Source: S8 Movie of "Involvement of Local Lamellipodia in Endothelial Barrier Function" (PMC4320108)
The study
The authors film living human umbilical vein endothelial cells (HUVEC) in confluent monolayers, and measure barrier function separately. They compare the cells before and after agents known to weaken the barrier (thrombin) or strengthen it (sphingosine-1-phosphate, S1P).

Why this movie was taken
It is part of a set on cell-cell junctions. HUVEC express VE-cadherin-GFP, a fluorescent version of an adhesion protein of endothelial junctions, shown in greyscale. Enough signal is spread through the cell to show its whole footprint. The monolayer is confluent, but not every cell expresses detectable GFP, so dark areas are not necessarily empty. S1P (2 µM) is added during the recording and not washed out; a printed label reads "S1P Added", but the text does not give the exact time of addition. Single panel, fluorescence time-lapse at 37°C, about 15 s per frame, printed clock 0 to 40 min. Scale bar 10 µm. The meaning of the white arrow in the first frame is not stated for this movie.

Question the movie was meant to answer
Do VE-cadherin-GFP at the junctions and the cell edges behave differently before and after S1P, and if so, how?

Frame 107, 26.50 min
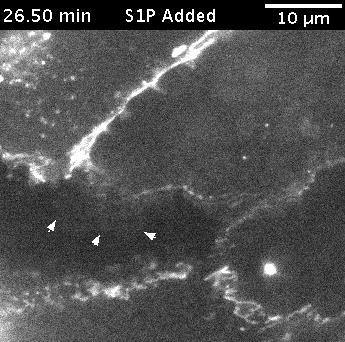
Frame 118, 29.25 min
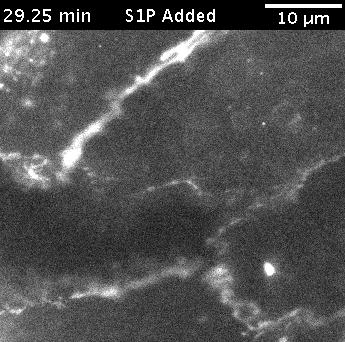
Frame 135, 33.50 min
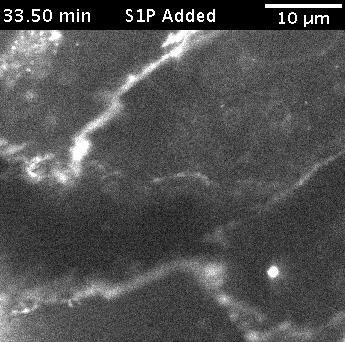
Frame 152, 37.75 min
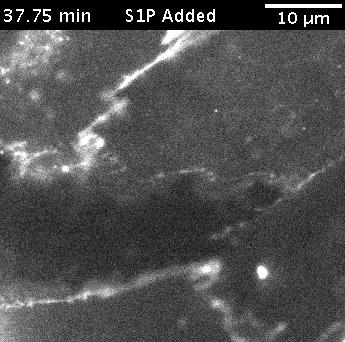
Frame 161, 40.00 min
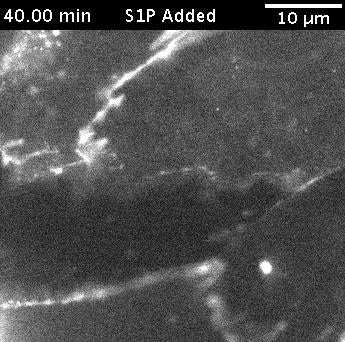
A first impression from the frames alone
Mirror-image VE-cadherin lobes precede a stable sideways step in a nearly straight junction. Seen: at 26.50 min two faint lobes flank a thin point of the junction, one on each cell's side. The stretch becomes diffuse (27-33 min). From about 35 min it resolves into two offset segments, each ending in one of the lobes, and the step lasts to 40.00 min. Inference: the overlap may reverse order here, with one cell on top on one side of the point and the other cell on top on the other side. The two membranes would then slide in opposite directions and shear the line. The notes record a diffuse stretch and later a step, but not the paired lobes that seem to seed it. Local opposing tension on a thinned contact is an alternative.

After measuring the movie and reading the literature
One border step followed paired faint flaps
At one spot on one border between two S1P-treated blood-vessel lining cells, faint flaps on opposite sides came before a lasting sideways step of about 1.5 µm, but another paired spot on the same border straightened out, so the flaps do not reliably predict a step.

One event, in one junction of one movie, carries this finding. The tests that would decide its cause, two-colour z-stacks showing which membrane is on top and an actin marker, cannot be run here. The test that could be run, whether paired lobes foretell a step, came out against a general rule. A screen of the same junction favoured two paired sites: one stepped; the other, with paired spurs from about 11 to 26 min, straightened. In S7, a step-like kink of about 1.1-1.4 µm occurred without a clear pair. Pairing is thus neither sufficient nor, apparently, needed.

What is seen is nevertheless real. At 26.5 min faint lobes lie on opposite sides of a thin contact, about 0.8 µm apart along it. They exceed noise by many times but differ in age: the bright-cell lobe is present by 24-25 min, the other rises at 25.5-27 min. The line between broadens from about 7.5 to 12.5 px. Focus declines across the field, but the adjoining segment keeps its width, so most broadening is local.

The offset was already 0.3 µm at 23-24 min, before the second lobe. It reached 0.6 µm by 28 min and 1.67 µm by 36 min, then remained at 1.4-1.6 µm. The first reader's 35 min is therefore the end of growth. The upper segment moved steadily towards the bright cell while the lower stalled. Its small reversal of about 2 px is no larger than the wander of independent windows, so opposite sliding is unproven. Meanwhile the patch split into two ridges that overlap along the junction.

The sequence resembles junction-associated lamellipodia in HUVEC and, most closely, junction-based lamellipodia in zebrafish, which form a double junction and pull the old line forward. I infer ordinary lamellipodial remodelling at a thin contact (about 0.5), with unequal movement or tension the main rival (about 0.35). Reversal of overlap order remains possible, but a lobe may belong to either cell.

The source paper reports protrusions beyond the belt and belt widening. Fig 4C analyses the lower junction of this movie. Fig 2 and S6 Fig measure GFP-actin protrusions, whose frequency is near baseline again by 15-20 min after S1P. I found no mention of this step. S1P dependence is untested.

What remains is one new arrangement of a known process. A useful next count would be opposite lobe pairs, one-sided lobes and subsequent steps over many junctions, with and without S1P.

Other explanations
1. Differential cell movement or tension across a thin contact, lobes incidental. FOR: segments move at different speeds; offset precedes the second lobe; paired site A did not step and the S7 kink lacked a clear pair. AGAINST: simple shear does not require local broadening and two ridges. About 0.35; can act together with the first.
2. Tilted or folded contact out of focus. FOR: wide field and falling sharpness. AGAINST: the right segment keeps its width, and the step persists when the line sharpens after 37 min. About 0.12 for a real fold; under 0.05 that the step itself is a focus artefact.
3. Reversal of overlap order (first reader), a special case of the best explanation. FOR: lobes on opposite sides. AGAINST: one fluorophore; a lobe may be a ruffle of the cell on whose side it lies; opposite sliding not established once field wander is considered. Untested.
4. Specific to S1P: no matched untreated junction; the S7 kink speaks against S1P being needed for a step of this size, though that movie includes thrombin.

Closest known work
Nearest: PMC6119192 (opened, passages): zebrafish junction-based lamellipodia with diffuse VE-cadherin, new junction at the front, double junction, old junction pulled forward. Same: patch, two lines, displacement. Differs: in vivo, at poles of junctional rings; no oppositely directed pair leaving a step in passages read.
PMC5738342 (opened, passages): HUVEC JAIL at low VE-cadherin sites, plaques that cluster into junction, small lateral JAIL permitting relative cell movement. No paired step in passages read.
PMC7815704 (opened, passages): JAIL review, 1-5 µm protrusions overlapping neighbours.
PMC4947187 (opened, passages): unbalanced pulling moves focal adherens junctions; supports the tension rival.
PMC4320108 (source, opened).
What is left as new: only the arrangement, two oppositely placed lobes at adjacent points followed by a lasting step, in one event.

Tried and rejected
Focus as the whole cause: rejected. Equal and opposite sliding: not established. Onset at 35 min: rejected. Pairs as predictor of a step: not supported, 1 of 2 sites, and a kink in S7 without a clear pair. My earlier statement that lobe positions forecast direction 2 of 2 is withdrawn: the two segments are one event and not independent. Global phase correlation was unsafe because the moving junction dominates it; independent windows were not validated on a known motion and disagree by 2-3 px. The first whole-junction step search was swamped by branched ends; the second was restricted to the middle, and its late values of 15-21 px near position 28 come from the lower end or a tilted baseline. The S6 screen followed approximate hand-placed axes; high pair scores near position 20 (up to 106) lie at the branched lower end of the junction and were not counted, so S6 absence is by eye. Searches for alternating overlap and zigzag junctions gave no match.

